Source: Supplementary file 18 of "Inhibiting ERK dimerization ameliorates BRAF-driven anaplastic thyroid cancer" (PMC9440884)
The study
The authors treat four human anaplastic thyroid carcinoma cell lines, two with BRAF mutations (8505c, OCUT2) and two with RAS mutations (CAL62, HTH83), with DEL-22379 or the MEK inhibitor U0126, and test signalling, growth, adhesion, invasion and migration.

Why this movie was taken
It is one of 16 representative movies, one per cell line and condition (DMSO vehicle, 1 or 2.5 µM DEL-22379, 10 µM U0126). File order suggests CAL62 (K-RAS mutant) with DMSO, but no label confirms line or treatment. A confluent monolayer was treated with mitomycin C for 2 h to halt proliferation, scratched to make a cell-free gap, washed, and filmed in medium with 10% serum. Single panel, greyscale transmitted light, no fluorescent marker. 25 frames; the paper gives 20–24 h of recording, but the frame interval and scale are not stated.

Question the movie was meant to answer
How do the cells at the gap behave over about a day, and how much of the cell-free area, if any, becomes occupied?

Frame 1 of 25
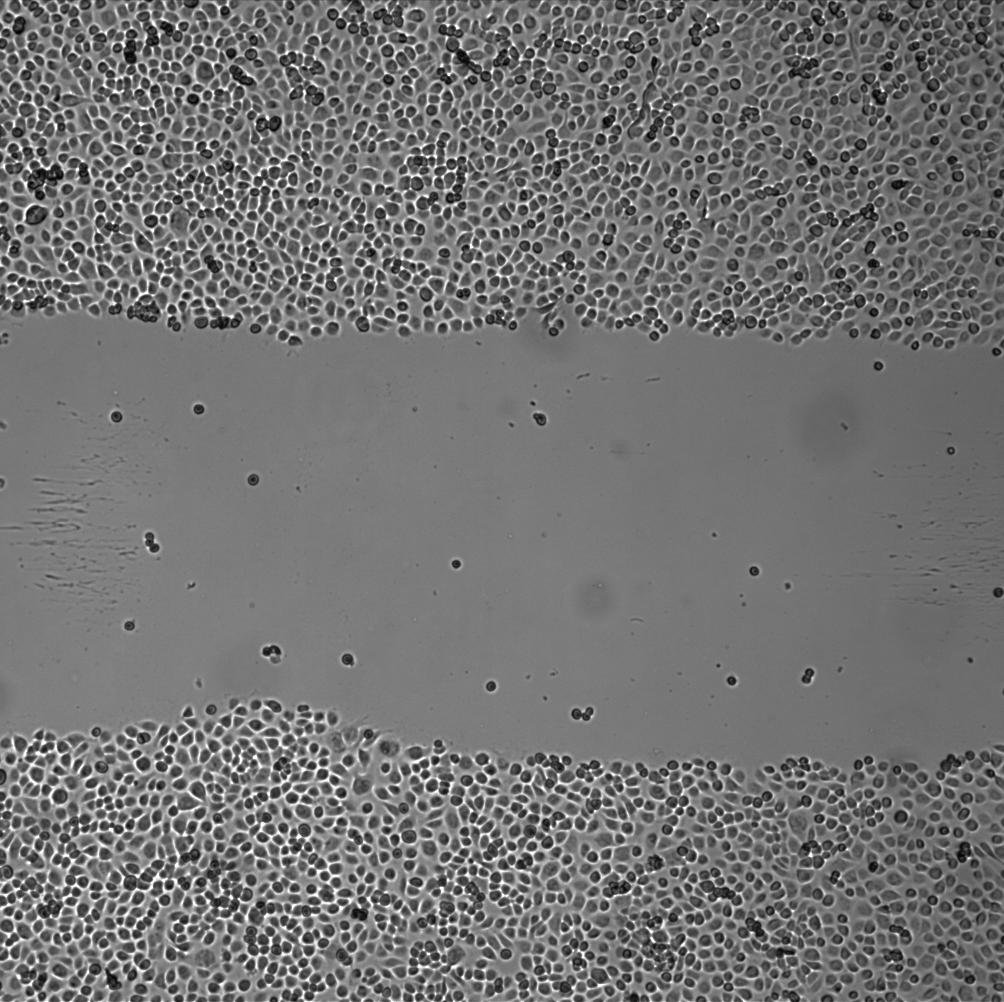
Two sheets of anaplastic thyroid carcinoma cells, probably CAL62 in vehicle, face each other across a strip the scratch has just stripped of neighbours. Cells packed like this are held in place by crowding and contact. In other epithelial and carcinoma sheets, losing contact on one side lets margin cells polarise: Rac-driven actin polymerisation pushes out a lamellipodium, integrins grip the substrate, myosin pulls the body forward, and followers are drawn along or given room to spread. ERK signalling, which mutant K-RAS would keep active, often supports this by promoting protrusion and adhesion turnover. Because mitomycin C blocks DNA replication, any advance should come mainly from migration and spreading rather than from new cells.

At this moment the sheets have not visibly responded. The margins are abrupt, and their cells are compact and rounded, much like those deeper in, with no broad lamellipodia resolved. Dark, rounded clumps along the edge are probably cells damaged or peeled back by the scratch, and the few isolated round cells in the gap look unspread, so they may be loose survivors or dying cells. The gap spans roughly two-fifths of the field's height, and its floor is essentially bare, apart from fine streaks probably left by the scratching tool.

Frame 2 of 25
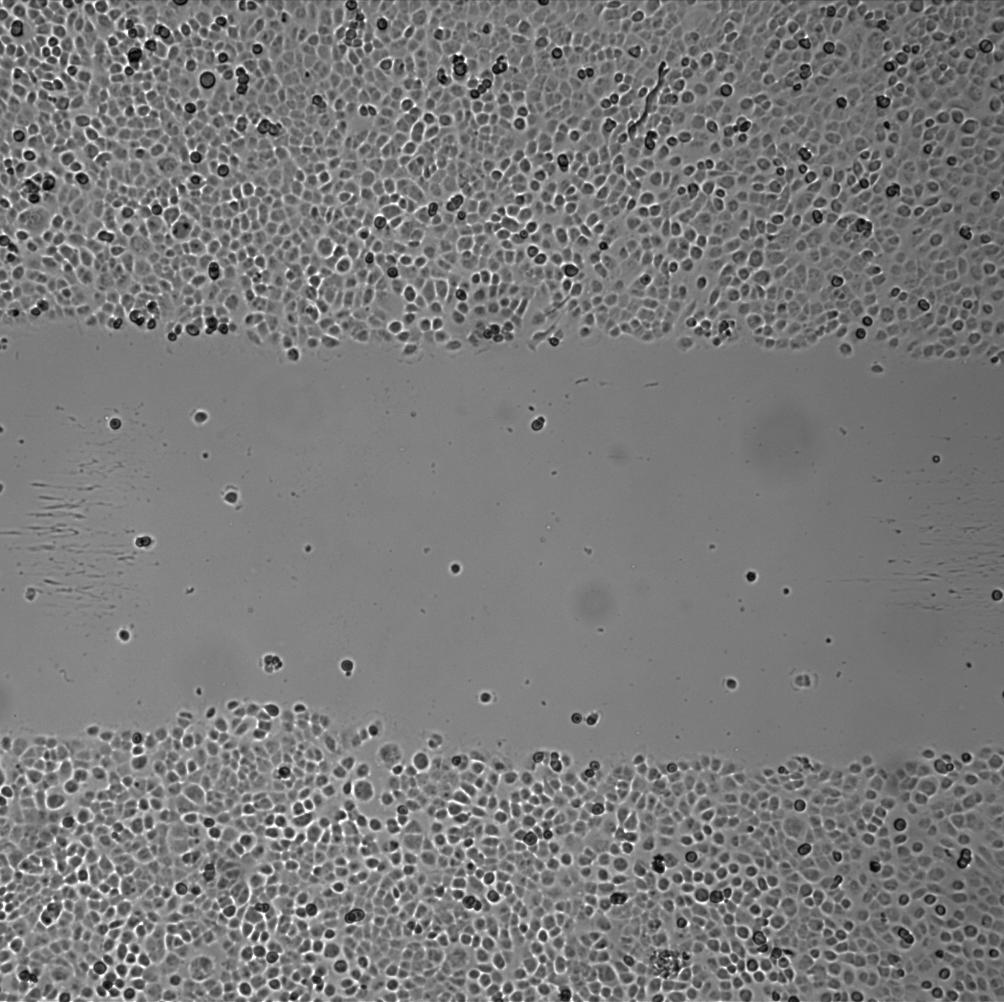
The sheets are re-spreading before they really migrate. Cells on both sides have flattened: many that were compact and bright-rimmed are now paler and polygonal, pressed against their neighbours, and fewer dark round cells remain. Handling, washing and the medium change had probably left them contracted, and in warm serum they rebuild integrin adhesions and relax onto the substrate; the floor streaks stay equally sharp, so focus does not explain the change. Some of the dark cells may have settled back in and others floated off.

Both margins have crept forward by a similar, small amount once the drift of the whole field is removed: about a quarter to a third of a cell width on average, and somewhat more along one stretch of the upper margin. The front is still a fairly even line, so this first gain fits flattening of margin cells better than directed crawling. A few loose cells in the gap, including a pair near the lower sheet and one just off the upper edge, now look paler and flatter, suggesting that at least some are viable and attaching.

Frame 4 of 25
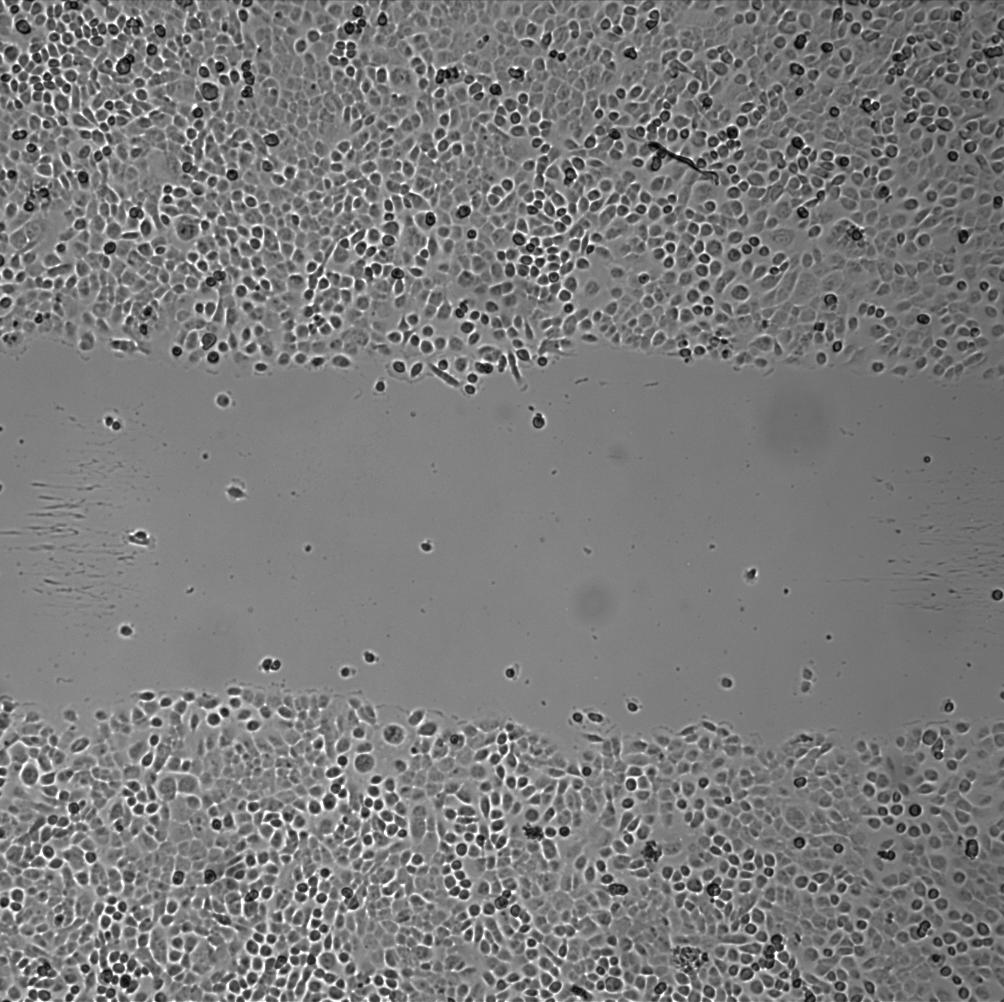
Both sheets have moved from re-spreading to active advance. The floor streaks have stayed put while both margins gained ground over two successive frames, narrowing the gap by about an eighth, and by nearly a fifth in places. The lower sheet advances slightly faster than the upper one. A thin, pale rim lies ahead of the cell bodies along parts of its front, consistent with lamellipodia gripping bare substrate before the bodies follow.

The fronts are becoming uneven: elongated cells protrude from the upper margin beside a stretch that has barely moved. Behind them, cells rearrange and loosen, with flat lamellae visible between compact bodies. This suggests that followers spread into released space and that adhesion between neighbours is fairly weak, as expected of a dedifferentiated carcinoma.

Some loose cells are viable and motile: at least two in the gap have shifted by about a cell length or more past stationary debris. Two others have probably divided. Each was a single large round body and is now two smaller ones, in one case already moving apart, with no neighbour close enough to have joined it. Mitomycin C slows S phase rather than stopping it outright in other human cells [PMC4278321], and cells already past replication can probably still divide, so proliferation is reduced here but not absent.

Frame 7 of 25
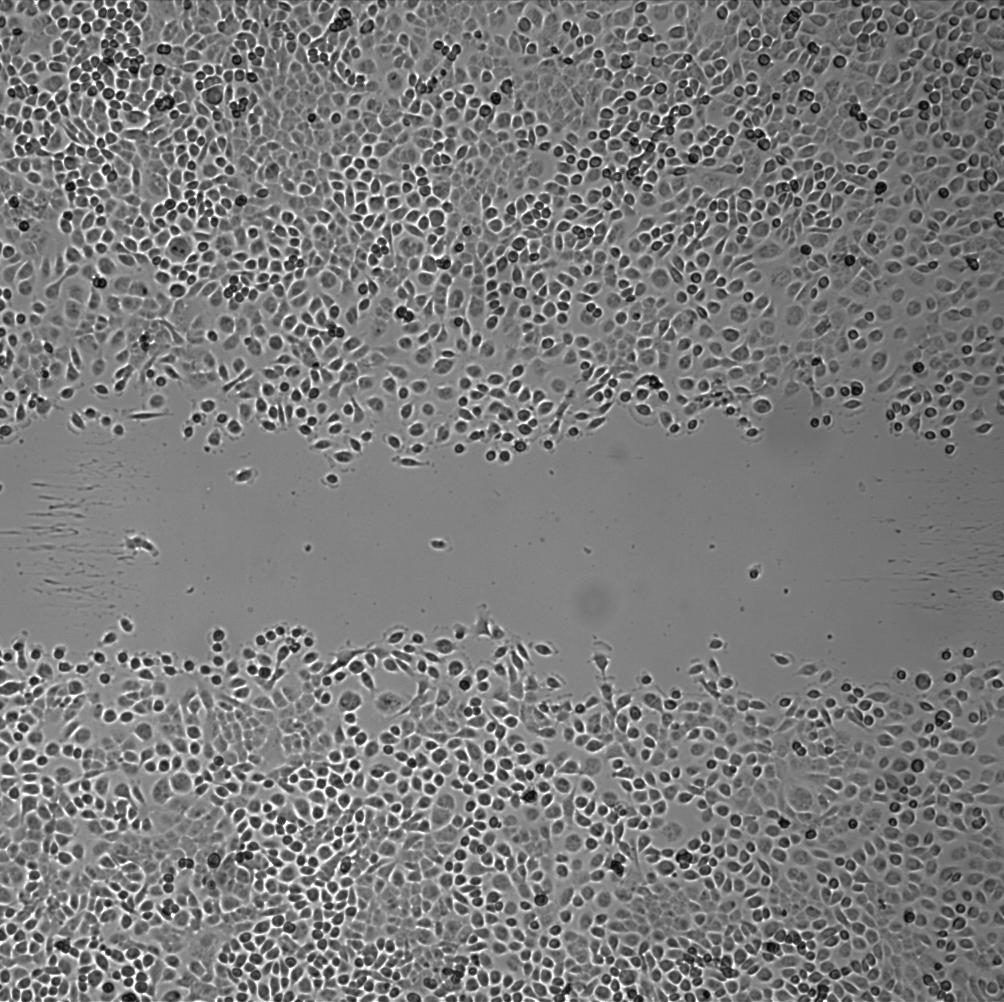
Both sheets are now migrating at an established pace. The gap has lost roughly two-fifths of its width since frame 4, with gains in every frame and faster than before, so a brief relaxation can no longer explain the closure. Both margins contribute about equally.

The advance is loosely coordinated rather than a tight epithelial front. At the lower margin, a few cells extend pointed or fan-shaped protrusions with the body trailing, and some marginal cells stand clear of their neighbours. The stretch of upper margin that had lagged is now moving too. Weak cell–cell adhesion probably lets individuals outrun the sheet.

Cells just behind the margins are more widely spaced and often broadly spread, while deeper cells stay packed. Followers therefore seem to be moving and spreading into released space, as expected if migration does far more of the work than the occasional division.

Several loose cells have been overtaken by the fronts. One mid-gap group of survivors, probably two or three cells in contact, drew out into a rod and then shortened into a flatter shape with little net travel, which suggests active but poorly persistent motility.

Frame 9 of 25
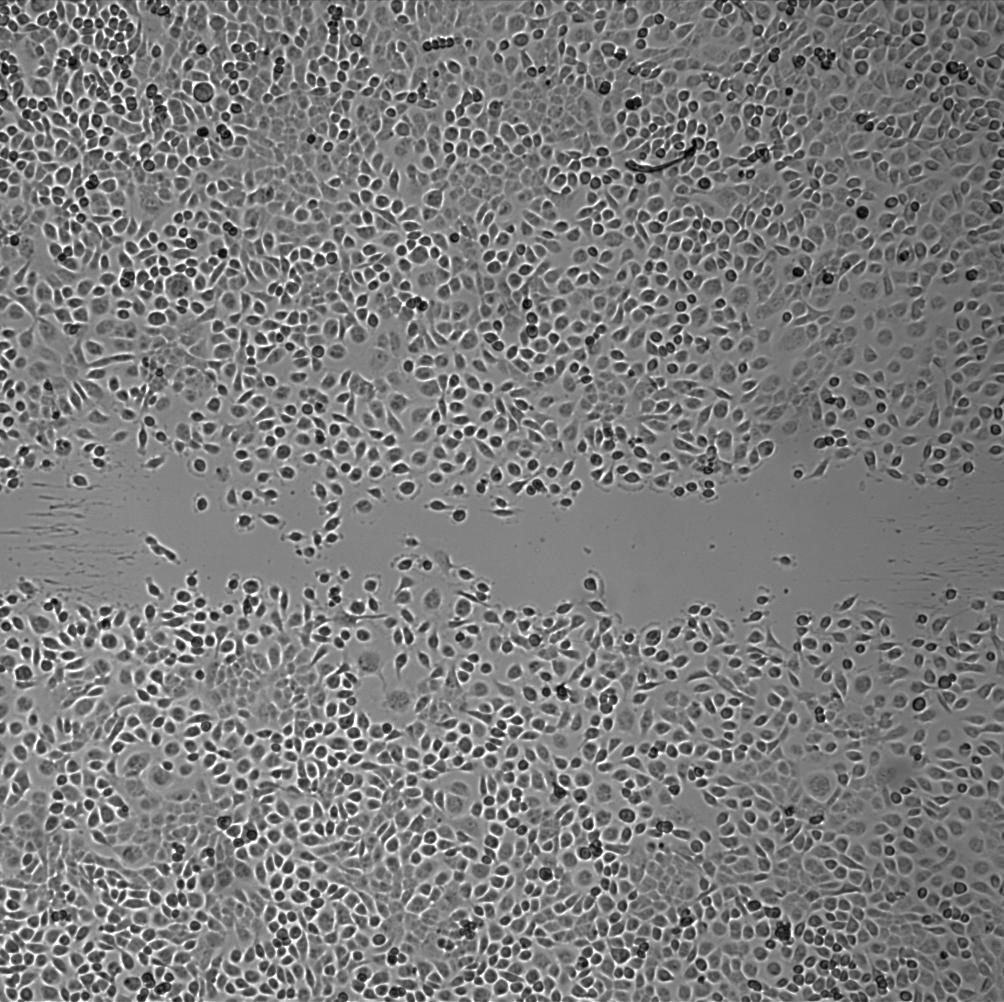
The sheets are closing faster still. The gap has lost about three-fifths of its remaining width in two frames, with both margins crawling over the fixed floor streaks.

Cells now break from the upper front as a loose stream: several slender cells emerge together, then move farther out. Opposing cells from the lower sheet come within a cell length or two of them, yet no continuous bridge has formed. Weak cohesion, with persistent protrusion into open substrate, probably explains this scattered advance. A fan-shaped leader at the lower margin has also kept advancing, so its polarity lasts across frames.

Behind it, one very large flat cell shifts toward the gap while its equally large neighbour stays nearly in place. Followers therefore also move individually, rather than being pushed as a block.

One survivor in the wider part of the gap stretched and travelled about two cell widths, showing that single cells can migrate without a sheet behind them.

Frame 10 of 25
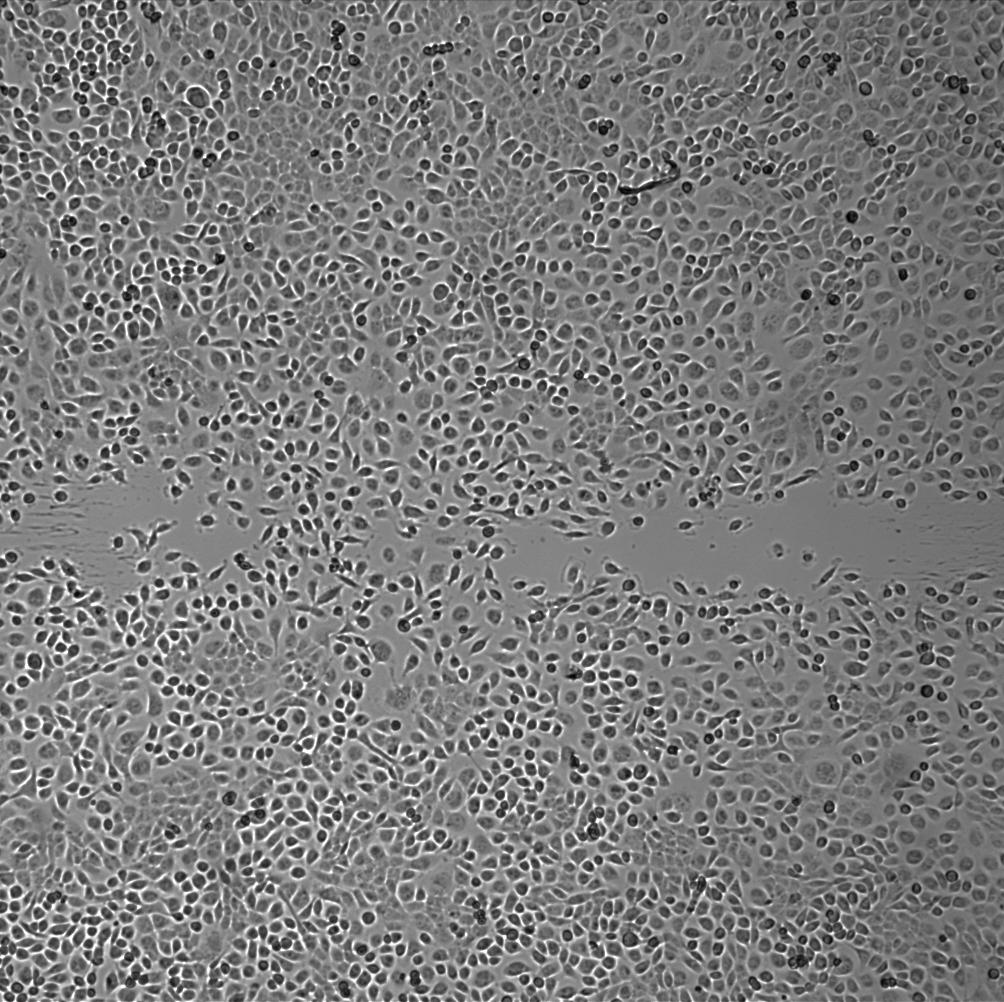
The two sheets have met. Cells from the upper stream and the advancing lower front now form a loose bridge in the narrowest part of the gap, dividing it into two separate pockets. The join looks interleaved rather than like a sealed seam: cells of mixed shapes sit there with small bare spaces between them. This fits weak adhesion and suggests that contact has not stopped local rearrangement, although one frame cannot show whether locomotion there is slowing.

Elsewhere both fronts keep crawling past unmoved floor specks, and the wider pocket has narrowed by nearly half even where it is most open. Beside the bridge, several upper-front cells are drawn out along the margin instead of straight across, perhaps because neighbours ahead redirect their protrusions. Farther along, two small cells have left the upper edge and stand alone on bare substrate.

The elongated survivor group has opened into several arms with little net travel. Two small cells now lie near where another survivor was alone; a division or an incoming neighbour could explain this.

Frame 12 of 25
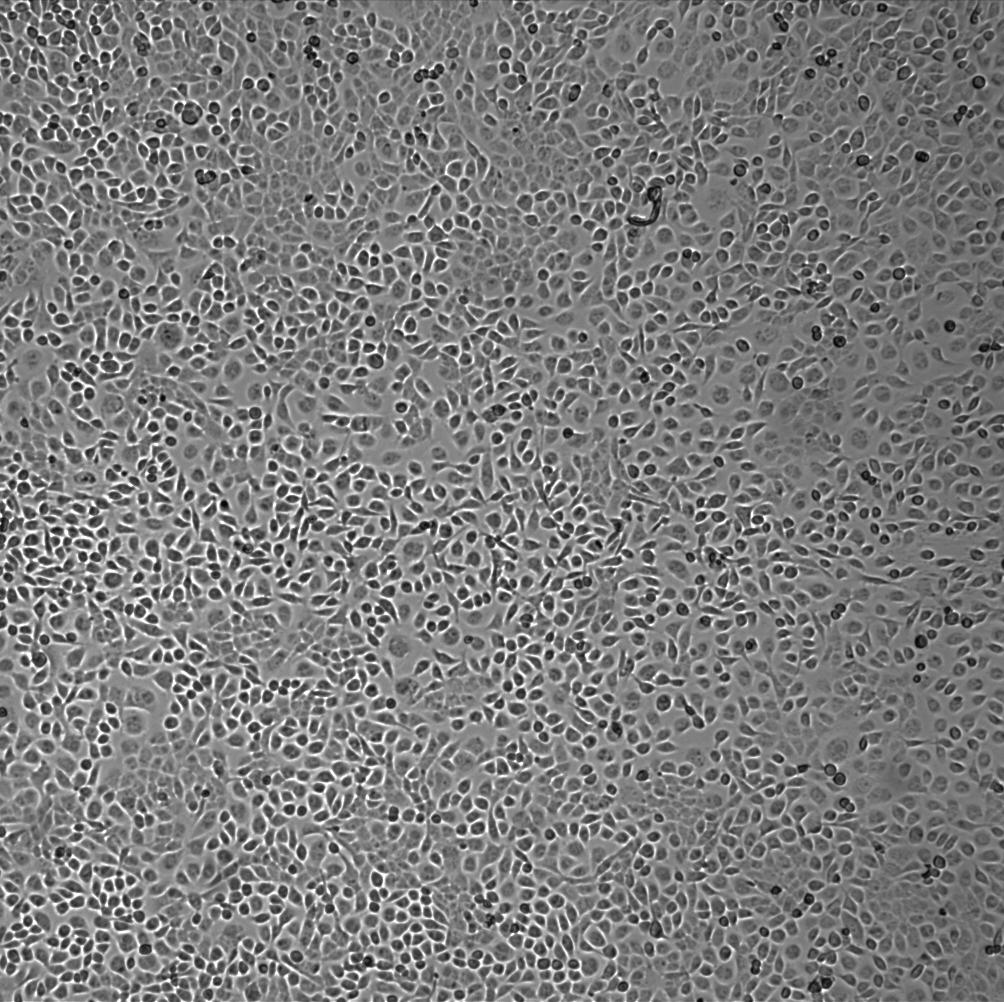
The two sheets have nearly finished closing the gap, less than halfway through the recording. The separate pockets filled quickly: after one frame only the streaked ends still had obvious open floor, and now a small sparsely occupied patch persists at one end. Lone survivors and breakaway cells can no longer be told apart from the arriving population.

Movement extends well behind the fronts. In the upper sheet, large flat cells and a dark clump near the old margin have shifted toward the gap much farther than cells deep in the sheet, while the lower sheet shows a smaller opposing shift. This gradient suggests that followers crawl and spread as leaders free space, although it does not exclude a contribution from dividing cells.

Cells kept converging after the first contact, and packing in most of the old gap has already caught up with the areas behind it. First contact therefore did not halt migration. Many cells there remain spindle-shaped with small spaces between them, so the gap is occupied rather than sealed by an ordered epithelium.

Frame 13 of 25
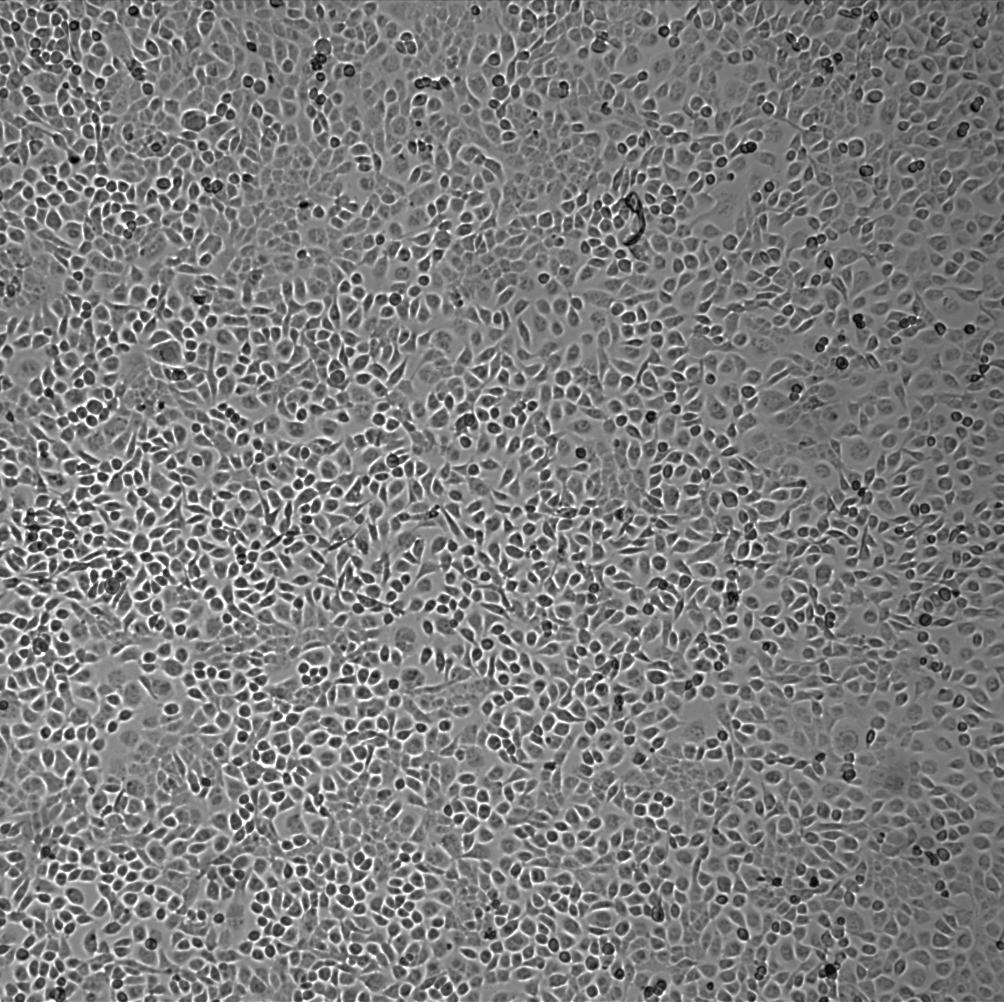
The sheets have now occupied essentially the whole gap: cells have entered the last sparse, streaked patch at its end, leaving only small spaces between them. That patch filled within one frame interval, so migration was still brisk there just before closure.

Occupation has not switched off movement elsewhere. Large flat cells and dark clumps in the upper sheet have shifted toward the old gap by roughly a cell length, and recognisable large cells in the lower sheet have shifted the opposite way, into territory that was already filled. Polarity set up while space was open probably persists for a while, and tension or unequal crowding may help carry followers forward. Contact inhibition of locomotion, if it operates, is therefore not yet stopping the population.

Many cells in the former gap remain spindle-shaped and variably oriented, with no aligned seam, as expected of weakly cohesive carcinoma cells still exchanging neighbours. Some rounded pairs lie among them, but they could be late divisions or neighbouring unhealthy cells.

